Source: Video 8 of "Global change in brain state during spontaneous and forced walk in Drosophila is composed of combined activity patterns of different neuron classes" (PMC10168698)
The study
The authors use fast light field microscopy to image calcium signals across the whole brain of head-fixed adult female flies with free legs, while cameras film behaviour. They compare walking that the fly starts itself with walking imposed by a motor.

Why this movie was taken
The connection between the brain and the ventral nerve cord (VNC) was cut surgically, and the fly was placed on a treadmill, a small motor-driven rod covered with rubber that can be turned on and off (1.5 to 6 mm/s in the study). Neurons express the calcium sensor GCaMP (brighter when calcium rises); the exact driver and GCaMP version for this fly are not stated. Layout, inferred from the frames and methods: left, brain fluorescence, probably a maximum projection of the change in signal (ΔF/F); right, infrared side view of the fly above the rounded substrate. No clock or scale bar is visible; frame rate and playback speed are not given.

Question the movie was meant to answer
With the brain and VNC disconnected, what do the legs do on the treadmill, and what does the brain signal do over the same time?

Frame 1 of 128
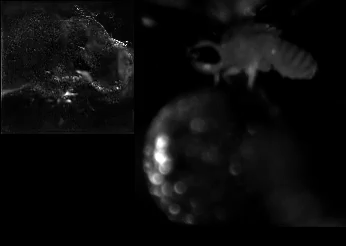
The fly's walking system has been split in two. Leg motor neurons and the local circuits that pattern stepping lie in the ventral nerve cord in the thorax. Normally, descending neurons carry the brain's commands to start, steer and stop through the neck connective, while ascending neurons return information about leg movement and motor state. In intact flies, walking comes with a broad rise in brain activity. With the connective cut, the cord still has its motor neurons and leg proprioceptors, so a moving substrate could still drive or drag the legs, but the brain should no longer receive news of it by that route. Vision, antennae and direct mechanical disturbance of the head remain possible inputs.

At this moment the brain shows no widespread GCaMP rise: most neuropil is dark and grainy, with small bright patches along the lower central region and a thin bright rim on one side. The rim probably reflects slight tissue movement or low-baseline noise at edges, rather than neuronal calcium. The fly is held above the treadmill with its head facing left and its proximal leg segments extending down; the leg tips are too dim to confirm contact. One frame cannot show whether the legs are stepping or the rod is turning, so this is only a starting reference.

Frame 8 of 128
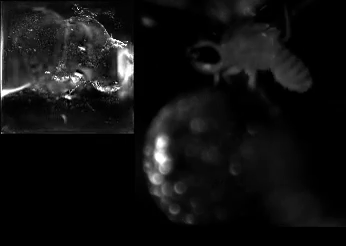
The ventral nerve cord is producing movement without the brain. The abdomen flexes downward, straightens, then flexes again, and thin limbs, probably hind legs, rise behind the thorax and sweep over the back. The rod's surface spots stay in place, so the treadmill is off and is not dragging these body parts. The posture resembles hind-leg grooming; decapitated flies are known to groom when touched (PMC4107972), showing that cord circuits can trigger such movements. The trigger here is unknown, perhaps mechanical irritation or spontaneous cord activity.

The brain brightens over the same interval, and broadly: the typical signal in the neuropil about doubles, while the lateral margins rise three- to fourfold. The rise is under way before the first large abdominal bend, so it cannot simply be news of that movement arriving from the cord. Brain calcium driven by inputs in the head is possible. Tissue displacement also remains likely, because margins and boundaries gain most, bright and dark edges pair up centrally and dim areas outside the brain brighten too. Abdominal contraction could add to a shift by pushing haemolymph forward, but did not start it visibly.

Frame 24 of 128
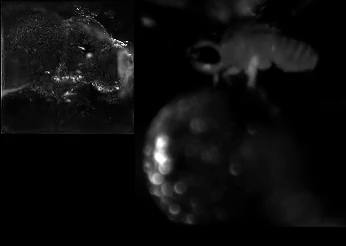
The ventral nerve cord is still driving bouts of limb and abdominal movement without descending commands. The abdomen straightens while a thin limb, probably a hind leg, extends back past its tip; the abdomen then bends down again, a limb rises above the thorax and a leg beneath the body changes posture. By the end the abdomen is nearly horizontal and the raised limb is no longer visible. The rod's spots stay fixed, so this is not treadmill-driven stepping. Local cord circuits, with leg feedback, probably sustain these grooming-like or postural movements.

The brain signal falls during this activity: both lateral streaks stay bright at first, then fade together as the diffuse neuropil signal weakens. Its failure to follow each abdominal bend weakens my suggestion that contractions directly displace the brain; slower tissue drift or decaying calcium remain possible. A compact spot appears late and persists, perhaps local neuronal calcium or shifted tissue, but there is no brain-wide rise accompanying the renewed movement.

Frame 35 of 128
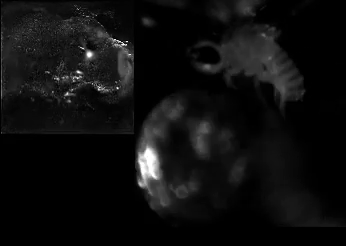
The treadmill has now started, so the isolated ventral nerve cord and legs face an imposed stimulus. The rod's surface spots hold still for most of the interval, then shift and change pattern near the end. Abdominal flexion and a limb raised over the back come before this, so the cord began that bout without rod motion. Once the rod moves, the abdomen curls steeply down, the bright leg beneath the thorax leaves its fixed posture, and a thin leg hangs near the abdominal tip. Leg proprioceptors could be engaging local cord circuits, but passive drag or continued grooming would look similar; no stepping cycle is resolved yet.

The brain shows no widespread GCaMP rise at onset, as expected if ascending feedback is cut. Lower central patches flare briefly before the rod moves, and the lateral streaks weaken afterward. The compact spot also brightens before onset and stays bright, so the treadmill did not trigger it; local calcium or tissue shift could explain it.

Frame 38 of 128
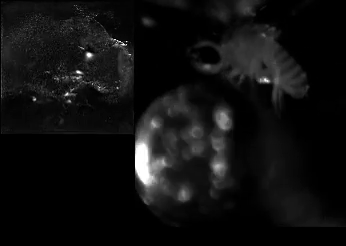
The legs are now moving repeatedly on the turning treadmill, so the isolated ventral nerve cord is probably helping to produce walking-like movement without brain commands. The rod's spots are rearranged in every frame, confirming continuous rotation. Leg segments beneath the front of the thorax hang down, tuck in, extend again, then fold back, while the middle and hind legs also change posture. Drag alone should mainly sweep legs one way, so this return suggests active swing, presumably cued by leg proprioceptors signalling stretch and load. Elastic recoil remains possible, and with the tips hidden and too few frames per cycle, coordination between legs cannot be judged. The abdomen stays low, lifting only slightly.

The brain does not follow: no broad GCaMP rise develops, and the lateral margin fades further. One small lower lateral spot brightens after onset and persists; this could be local calcium or tissue shift. The dissociation fits loss of ascending input, although without an intact comparison here it is not proof.

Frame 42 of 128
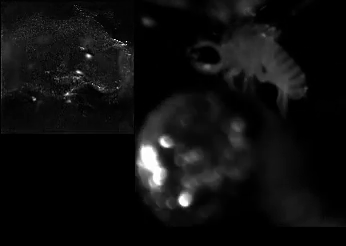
The isolated ventral nerve cord keeps the legs in changing postures while the treadmill turns, which supports repeated movement rather than one passive sweep. The bright leg segment beneath the thorax disappears from its earlier position, front-leg segments fold up behind the head and then hang down again, and the hind limbs separate near the abdomen before one forms an arch reaching backward. Cord circuits cued by leg stretch and load probably contribute. However, the rod's outline also shifts as it turns, so uneven contact could lift and release the legs mechanically; tips remain hidden and no leg can be followed through a full step. The abdomen stays flexed, without the large bends seen before onset.

The brain still shows no broad GCaMP rise. The compact spot dims and shrinks despite continued leg movement, so it does not track stepping. Faint diffuse patches in the neuropil by the end are too weak to separate from noise or slow drift.

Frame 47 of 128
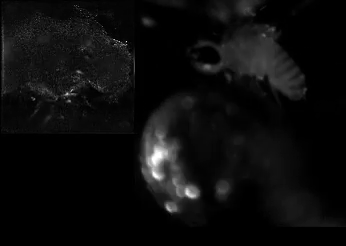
The isolated ventral nerve cord and its legs keep cycling through postures on the turning treadmill, now including a hind leg. One hind-leg segment shows upright against the side of the abdomen, is gone in the next frame, and leaves only a thin limb trailing below. The front legs spread beneath the thorax, then fold until little projects below the body. This lifting and folding fits swing phases generated by cord circuits using leg load and stretch signals. The rod's edge still wobbles as it turns, however, so mechanical lifting remains possible, and leg order cannot be read.

The brain again shows no broad GCaMP rise. The compact spot fades out and its neighbour dims while the legs keep moving, so neither tracks stepping. At the end, faint streaks fan out below the lower brain margin and a patch brightens beside them. Thin lines appear at both image borders at the same moment, so a small brain shift is likelier than neuronal calcium.

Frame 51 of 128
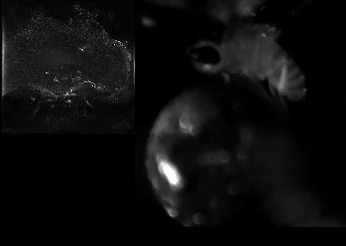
The isolated ventral nerve cord and legs return to an earlier posture, which strengthens the case for cyclic movement. A hind leg trails beneath the abdomen, reaches back toward its tip, then its bright proximal segment stands upright against the abdominal flank, as it did in the previous interval. Front and middle segments meanwhile drop below the thorax, fold away and reappear. A repeating lift and reach fits cord circuits switching between stance and swing on load and stretch cues, but the turning, wobbling rod could also impose a rhythm, and the sampling is too sparse to give step frequency or leg order.

The brain still shows no broad GCaMP rise. A few small spots appear within the neuropil and persist, perhaps local activity, while one lateral margin brightens gradually with a faint central haze. The streaks below the brain fade even as the border line beside that margin strengthens, so the single small shift I suggested does not explain both; slow drift remains plausible for the margin.

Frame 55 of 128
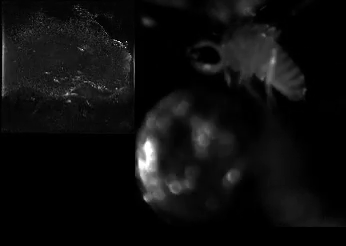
The isolated ventral nerve cord and legs now show a clearer fore-aft excursion, as expected if stance and swing alternate. A hind-leg segment moves back along the abdominal flank toward the tip, disappears from the flank, then a bright upright segment shows farther forward, where thorax meets abdomen, with its distal part hanging below. If this is the same leg, it has been carried back and then reset. Cord circuits could trigger that reset from proprioceptors signalling hip extension and falling load, a rule known from other walking insects (unloading: PMC5740276). Beneath the front of the thorax, a leg segment lengthens downward and then shifts back. The rod's edge drifts headward over the same frames, however, so changing contact could still help release or push the legs.

The brain shows no matching GCaMP rise: the central haze weakens only slightly, one lateral margin brightens for one more view before easing back, and the small neuropil spots persist without following the leg postures. The margin's slow course fits drift or decaying local signal better than stepping-related activity.

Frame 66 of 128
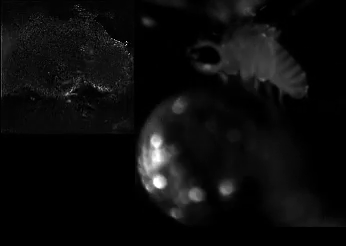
The isolated ventral nerve cord and its legs keep cycling, and the rhythm is too fast to be lifting by the rod's wobble. A hind leg hangs back beneath the abdomen and then stands upright farther forward on the flank at least three times, with one backward hang separating each return from the next; the last return places it where thorax meets abdomen, where it becomes faint. Meanwhile the rod's edge makes a single slow excursion, about half of the roughly 20-frame cycle after which the rod's pattern recurs, so my wobble explanation is weakened. Front and middle legs also fold and extend, and as the hind leg makes that last return a front leg swings its bright segment forward beneath the head. Surface friction still acts on the feet, but cord circuits cued by leg load and stretch are the likelier source of the returns; leg order is unresolved.

The brain grows quieter: the lateral margin and the small neuropil spots fade while stepping-like movement continues, and no broad GCaMP rise appears. The lower central boundary sharpens with adjoining dark areas, which fits slow tissue drift better than neuronal calcium.

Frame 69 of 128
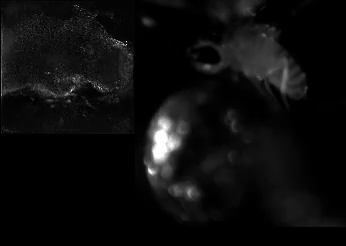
A hind leg appears to go through a stance-like backward excursion, the phase in which a walking leg would push the body forward. Its bright upright segment emerges where thorax meets abdomen, shifts slightly back, then stands well along the abdominal flank, with the proximal segment reaching rearward and the distal part extending below the belly. The front leg tucks away beneath the thorax, and thin limbs slant back under its rear. The rod's edge drifts tailward over the same frames, so this half of the movement could be carried by the substrate; the forward reset is the better evidence for active cord circuits. Extending the leg this far should load the hip proprioceptors thought to trigger swing, but no swing is seen yet.

The brain shows no broad GCaMP rise. Its lower border and small patches beside it brighten, weaken and brighten again without following the leg's smooth sweep, and a faint straight-edged lateral band appears late, so tissue movement or image alignment is likelier than calcium.

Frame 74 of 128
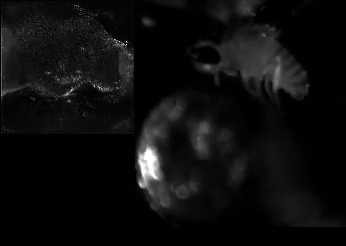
The isolated ventral nerve cord now gives the first hint of coordination between legs. The hind leg's bright upright segment leaves the abdominal flank, returns, leaves again, and reappears nearer the thorax. Each time it is gone, limbs hang near the abdominal tip and a bright front-leg segment shows behind the head; when it returns, the front segment folds away or leaves only a short limb hanging. Linked front and hind postures fit cord circuits that couple the segments, aided by leg load and stretch signals, although the shared moving substrate could also link them. The rod's edge creeps headward without following this alternation, further weakening wobble as the driver. With so few samples per cycle, the true step frequency and gait remain unknown.

The brain shows no matching GCaMP rhythm or broad rise. Both lateral margins brighten slowly, one as a straight-edged band, while the lower boundary persists and specks below it fade. Slow drift or image alignment explains this better than neuronal calcium.

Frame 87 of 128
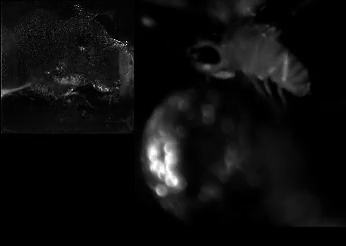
The isolated ventral nerve cord keeps the legs cycling on the turning treadmill, and a hind leg leaves and regains its flexed posture three times. Its bright segment stands upright on the abdominal flank, is gone while one or two limbs hang straight down near the abdominal tip, and is soon back; the third time, a short bright segment shows near the thorax-abdomen junction while the limb hangs. It then holds upright on the flank over several views, shifting only slightly. If this is one leg, repeated backward extension followed by a quick return fits stance and swing, probably triggered by hip extension and unloading. The rod's surface now shows the same patterns as on an earlier turn, yet the legs stand in different postures, so the rod's shape does not dictate where they go. Friction could still pull them back.

My earlier hint of front-hind coordination now weakens: a front-leg segment stays folded forward beneath the head both while the hind segment is off the flank and after it returns.

The brain still shows no broad GCaMP rise. A lower central patch strengthens gradually, perhaps local calcium, but one lateral border streak also brightens as the nearby band fades, so slow drift remains plausible. Neither follows the leg resets.

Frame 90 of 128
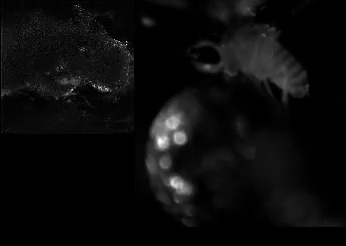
The isolated ventral nerve cord and legs complete another quick change at both ends of the body while the rod keeps turning. A hind leg's bright upright segment first shifts forward along the abdominal flank toward the thorax, a small reset, and in the next view a segment instead hangs below the belly much nearer the abdominal tip. If this is one leg, it has stepped forward and then been extended or carried back, as in swing followed by stance; the rod could supply the backward part but not easily the forward one. The folded front leg leaves the space beneath the head in the same step as the hind leg drops, leaving only a short stub below the front thorax. Here both segments vanish together, whereas earlier they alternated, which argues further against a fixed front-hind phase. The rod's edge drifts only slightly tailward.

The brain shows no GCaMP rise. The lateral band is already fading before the hind leg drops, and the opposite border streak fades with it, so slight tissue movement is possible. The lower central patch persists, unrelated to leg posture.

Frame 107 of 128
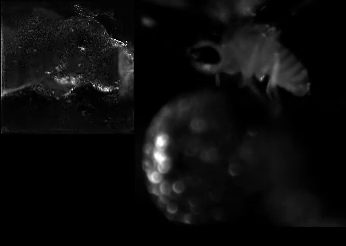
The treadmill has stopped, and the hind-leg cycling stops with it. The rod turns for about two more views, during which the hind leg leaves the flank and comes back upright where thorax meets abdomen; once the rod's spots hold one fixed pattern, that leg stays there and the limbs beside it barely move. The isolated cord therefore does not sustain this stepping alone. The rod was either dragging the legs or supplying the changing load and stretch that cue each step; stopping it removes both, so it cannot separate them.

One front leg still moves. Twice it extends forward beneath the head as a bright segment, each time withdrawing to a short, slightly shifting stub. With no rod motion to push it, cord motor circuits probably drive this, perhaps as postural adjustment or a grooming attempt.

The brain shows no broad GCaMP change beyond a slow, slight brightening. Streaks below it flash briefly around the stop, then the straight-edged lateral band and opposite border streak return and persist, which fits tissue displacement or misalignment. The lower central patch strengthens too, so local calcium remains possible, but it does not follow the front leg.

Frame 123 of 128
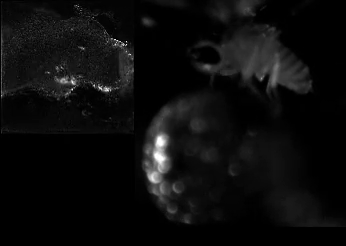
The isolated ventral nerve cord stays active with the treadmill off, but its visible output is largely confined to a front leg. That leg alternates between hanging straight beneath the head and drawing back as a short, hooked stub, and by the end hangs farther forward. The rod's spots stay fixed, so drag cannot explain these repeated reversals; front-leg motor circuits in the cord are probably producing searching, postural or grooming-like movements. The hind leg holds upright against the abdomen, through tonic muscle activity or passive resistance, and does not resume cycling. The abdomen lifts by only about three degrees, slowly, as if its flexion were relaxing.

The brain brightens slightly through the first half of this interval and then dims, while the front leg keeps reversing throughout, so the signal does not track the movement. The straight-edged lateral band and opposite border streak follow the same slow rise and fall and change most, again favouring tissue displacement or misalignment over calcium. The lower central patch persists through every leg posture, so any calcium there is not tracking the movement either.

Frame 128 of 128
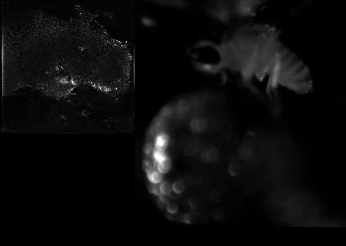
The isolated ventral nerve cord ends the movie still making small front-leg movements, without hind-leg cycling. The front leg hangs thin and straight beneath the head, then draws back to a short stub that tilts and ends hooked. The rod's spots stay fixed, so cord motor circuits probably drive this rather than drag. The hind leg stays upright and the abdomen still.

The brain shows no GCaMP rise. One lateral band fades within a few frames, then a straight-edged band and border line appear on the opposite side, as expected if the brain or its alignment shifts sideways. The lower central patch dims slightly.

Across the movie, the largest brain-wide brightening came early, with the rod still, and faded while the limbs kept moving; the brain then dimmed through the whole period of rod motion. In the paper's companion movie of a fly forced to walk on the rod (Video 7, connective presumably intact), the brain instead brightens more than threefold soon after the rod starts. The contrast fits loss of ascending input from the cord, though surgical damage or poor brain health could also contribute. Leg postures did not repeat with the rod's orientation, which favours active stepping, but drag on the feet is not excluded.

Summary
Leg motor circuits in the fly's ventral nerve cord can act without the brain, using signals from leg proprioceptors. Normally, descending neurons command them and ascending neurons report movement, mainly walking, back (PMC10076225); here that link was cut. The movie has no clock, so times are frame numbers. Before the rod turned (frames 1–32), the abdomen flexed and limbs, probably hind legs, swept over the back, resembling grooming. The rod turned from frame 33 to about frame 92. Between these, the legs folded and extended repeatedly, and a hind leg went back along the abdomen and returned to an upright posture many times (for example frames 55, 57, 60, 78, 81 and 84), several times per cycle of the rod's pattern. Leg load and stretch probably cued cord circuits, although drag also acted on the feet. After the stop, hind-leg cycling ceased while a front leg kept moving to the end. The brain signal about doubled early (frames 1–9), before any rod motion, then fell; it dimmed at rod onset and stayed low. Its margins and border streaks changed mostly in ways that fit tissue shift or misalignment.

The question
The movie answers most of it. The legs move repeatedly while the treadmill turns (frames 33–92). The hind leg's quick returns, and the different leg postures seen when the rod comes back to the same orientation, suggest active walking-like movement rather than lifting by the rod's shape. Leg tips are hidden and frames are too sparse to establish gait, or to exclude drag and elastic recoil. The brain answer is clearer: no widespread rise appears at onset or during rod motion, and the average signal is about 30% lower than just before. In the companion movie of a fly forced to walk on the rod (Video 7, connective presumably intact), it rises more than threefold. That is expected if brain activation by treadmill walking needs the neck connection. This compares one fly with one fly, and a fixed display scale is not known, so surgical damage remains an alternative.

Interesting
1. The largest brain-wide brightening came with the rod still (frames 1–9), was under way before the first large abdominal bend (frame 5), and faded while grooming-like movements continued. It could be tissue shift or calcium driven by head inputs; intact flies show no global rise when grooming (PMC6395010). I am confident of the timing, not of the cause. Imaging a calcium-insensitive fluorophore alongside GCaMP, in sham-operated and cut flies, would test this.

2. When the rod stopped, the hind leg held still while a front leg kept moving (frames 93–128). Hind-leg cycling may depend more on load and stretch, while front-leg circuits remain excitable. The difference is visible; the explanation is tentative. Repeated stops, silencing of leg proprioceptors and leg muscle recordings would test it and separate drag from active stepping.

3. A compact brain spot appeared around frame 20, peaked around rod onset (frames 33–36), then faded by frame 45 while the legs kept moving. Its rise began before the rod turned, and a dark patch sits beside it, so shifted tissue is as likely as local activity independent of the cord. My confidence is low. Simultaneous calcium-insensitive imaging, with anatomical registration across flies, would distinguish these.

